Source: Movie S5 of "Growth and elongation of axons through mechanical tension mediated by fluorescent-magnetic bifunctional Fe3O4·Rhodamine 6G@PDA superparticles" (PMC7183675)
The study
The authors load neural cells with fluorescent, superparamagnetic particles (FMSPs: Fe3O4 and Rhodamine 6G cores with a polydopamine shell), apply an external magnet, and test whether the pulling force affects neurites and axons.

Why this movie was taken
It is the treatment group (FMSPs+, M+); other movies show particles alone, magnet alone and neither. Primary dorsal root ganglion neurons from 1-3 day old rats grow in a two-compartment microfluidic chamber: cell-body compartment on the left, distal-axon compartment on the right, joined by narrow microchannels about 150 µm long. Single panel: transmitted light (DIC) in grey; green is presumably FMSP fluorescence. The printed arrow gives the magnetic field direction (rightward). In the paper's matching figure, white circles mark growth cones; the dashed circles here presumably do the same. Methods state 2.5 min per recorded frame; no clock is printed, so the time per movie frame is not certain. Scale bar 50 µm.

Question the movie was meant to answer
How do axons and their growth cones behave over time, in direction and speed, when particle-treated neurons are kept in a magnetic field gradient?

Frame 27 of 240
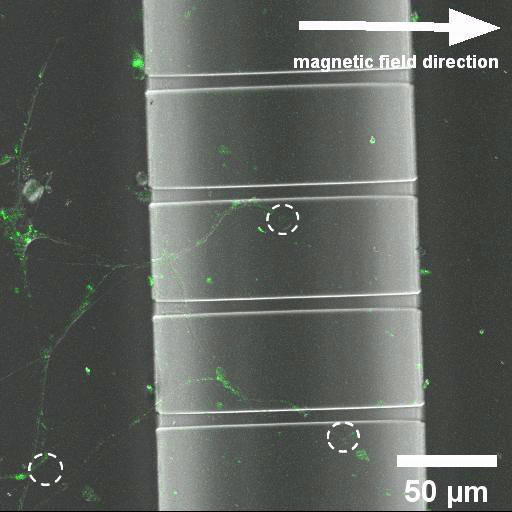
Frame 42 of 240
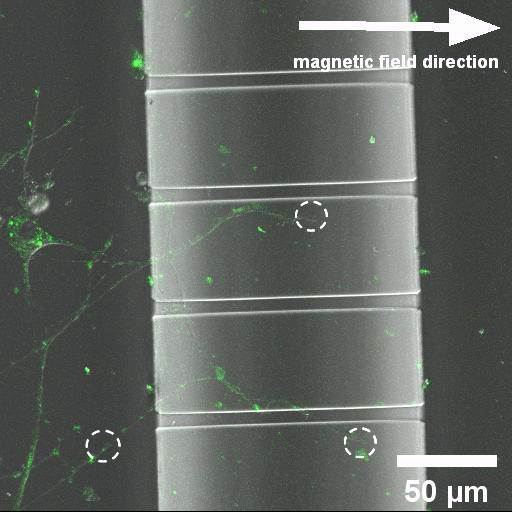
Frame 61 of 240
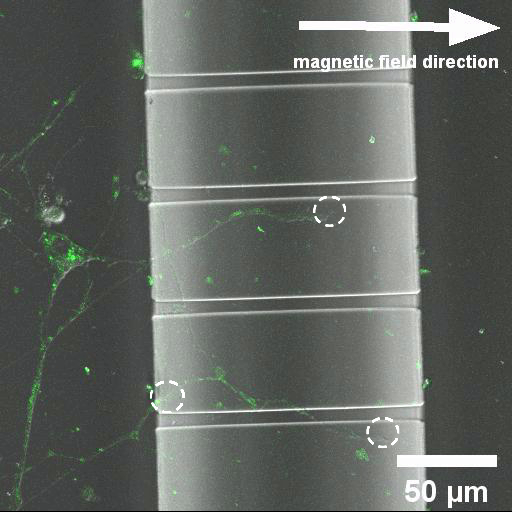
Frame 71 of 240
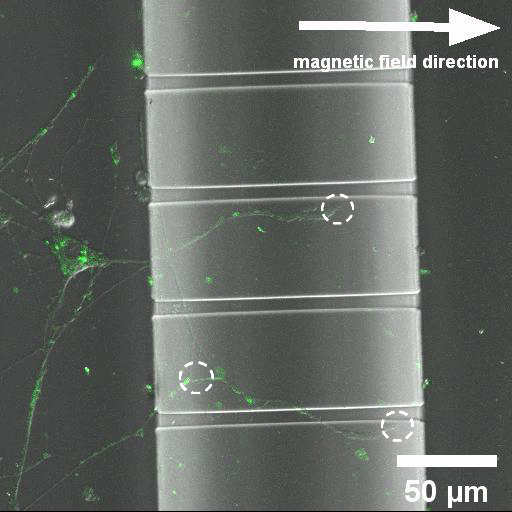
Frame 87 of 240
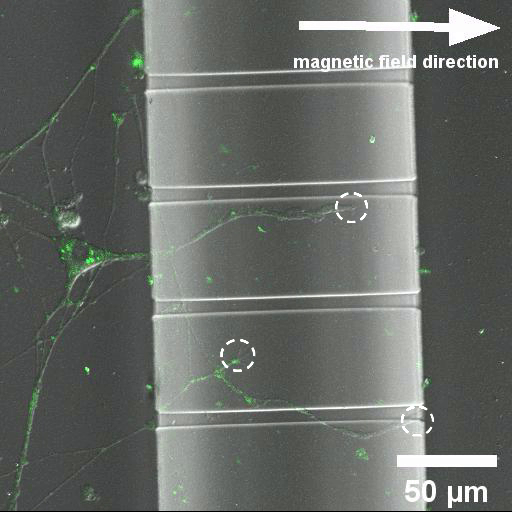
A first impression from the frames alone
Successive FMSP-loaded leading ends climb the same bundle but leave it in different directions. Seen: at least three loaded leading ends climb this bundle, and a fourth, broader body comes into view. The first leaves it and crosses the loaded cell's leading process, heading mostly across the field (about frames 28-89). The second climbs until about frame 118, then turns distally along an existing fine neurite. The third climbs along a fine neurite to the underside of the loaded cell body (about 205-230), with the broad body behind it. Inference: one lane with loaded travellers and an unchanged field gave several outcomes, so the tracks present at each exit may choose the route. The repeated arrivals could be follower growth cones or migrating glia rather than independent axon regrowth.

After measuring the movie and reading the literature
Particle-loaded tips climb one bundle, then part ways
Three nanoparticle-loaded cell tips climbed the same nerve-fibre bundle beside a magnet and left it differently: two followed a fibre seen ahead of them (one clear, one faint), the other crossed apparently bare ground, and two of the three travelled almost at right angles to the field.

What is missing comes first: the magnet was not reversed, no marker tells neurons from glia, and only three exits from one bundle can be counted. The cause of each turn is therefore untested.

Below the heavily loaded cell a neurite bundle runs up from the lower left. Loaded ends occupy it one after another and leave it differently. The frames contain no duplicates and shift by at most about 2 px, while the tips travel tens of micrometres.

The first end, already on the bundle when the movie opens, leaves at about frames 26-34, crosses the loaded cell's leading process and runs up the compartment, 81° off the field, 86 µm in 62 frames. No fibre was detected on its upper path beforehand; the same test found one after it had passed. A field-ward strand beside its exit was not taken, although that strand is measured only at frames 30-36 and judged by eye earlier. The authors did not circle this end in the frames viewed. At 2.5 min per frame it moved at 33 µm/h, the paper's treated mean, but the clock is uncertain.

The second end stalls at about frame 69, slides back about 12 µm, then advances and turns along a fine strand already plain in transmitted light, 32° off the field. It is circled from about frame 112.

The first reader missed the next event: a loaded swelling climbs, slides back, and meets another climbing pulse. The front that follows is the third end. It takes a faint existing fibre (z 4.0), 84° off the field, to the underside of the loaded cell. The broad body is continuous with its shaft, so is probably the same cell. The lane itself also zips and unzips.

So 2 of 3 exits used a fibre already there and 1 of 3 did not; 2 of 3 ran nearly across the field and 1 of 3 partly along it. Field direction alone does not account for these three exits, and tracks alone do not either. In Movie S7, without particles, 3 tips from one bundle diverge; Movie S8 gave no clear case.

Identity is open: sliding spindles and a granular body resemble migrating glia, and no glia-removal step is stated.

The paper does not describe this; Fig. 7a shows another tip. Joining, leaving and crossing of axons, and cells travelling on axons, are known. I rate it ordinary behaviour, useful mainly as a caution.

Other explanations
1. Travellers are migrating Schwann or satellite cells with leading processes, not growth cones. About 50% for T2 and T3, 25% for T1; this concerns identity and is compatible with the best explanation. For: spindle swellings that stall and slide back, T3's shaft running into a broad granular body, a dissociation with no stated glia-removal step, similar spindles in S6. Against: T1 has a cone-shaped end trailing a thin shaft. Untested: no nuclear or glial marker.

2. Magnetic pull sets the exits. About 8%. For: 1 of 3 (T2) leaves 32° off the field. Against: 2 of 3 are nearly perpendicular, and T2 had a fibre in place before it came. A small pull is not tested.

3. Exit directions are chance, with fibres neither choosing nor biasing. About 20%. With 3 exits from one bundle, 2 of 3 fibre-following cannot be told from chance.

4. A single oscillating structure. About 5% for the whole finding: T1's shaft persists while T2 climbs separately. But the two pulses at frames 141-194 could be one process or its cargo moving back and forth, so the number of travellers is uncertain.

5. Particle cargo moving inside fixed fibres. About 10% for the early T2 climb. Against at the exits: DIC fronts move with the green.

6. Drift, focus or spliced frames. Under 2%.

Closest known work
Nearest that I opened: PMC5478281. Mouse olfactory axons in culture zip and unzip along their shafts, also cross without joining, with a travelling ensheathing cell on the network; it states that growth cones meeting other axons have been much studied. Same: remodelling bundle, joining, crossing, a body travelling along it. What is left as new: only that 3 particle-loaded ends on one lane beside a magnet left at 81°, 32° and 84° to the field.
PMC3445819 (opened): Schwann cells migrate along sympathetic axons in time-lapse. Same: motile bodies on axons. Differs: explants, identified glia, no particles.
PMC3522601 (abstract only): single cultured Schwann cells switch between motile forms; possible match to stalls and slides.
PMC7404203 (abstract only): review of axon-axon signalling.
PMC7555211, PMC11529602, PMC11022966 (abstracts only): magnetic-particle guidance or pulling of neurites; the listed text does not mention existing fibres overriding the pull, but the full papers were not read.

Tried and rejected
Automatic T2 tracking jumped to the loaded cell; replaced by a front measured along the strand, whose heading is the strand's own, so it is not independent of the strand. The first ridge test did not remove the lighting slope: T1 0.7, T2 7.2, T3 5.3; repeated with a quadratic background, T3 fell to 4.0. The ridge test is unreliable beside T1's bright stub (0.5; -0.1 and -0.6 in a check, although DIC shows a strand) and for T3's alternative strand (1.4, 1.5), so I do not claim T3 rejected a field-ward strand. Searches on particle uptake by glia versus neurons and on pioneer/follower choice in DRG culture found nothing close. S8 gave no repeat. A possible mismatch between Fig. 7a times and movie frames was noted by eye, not pursued.

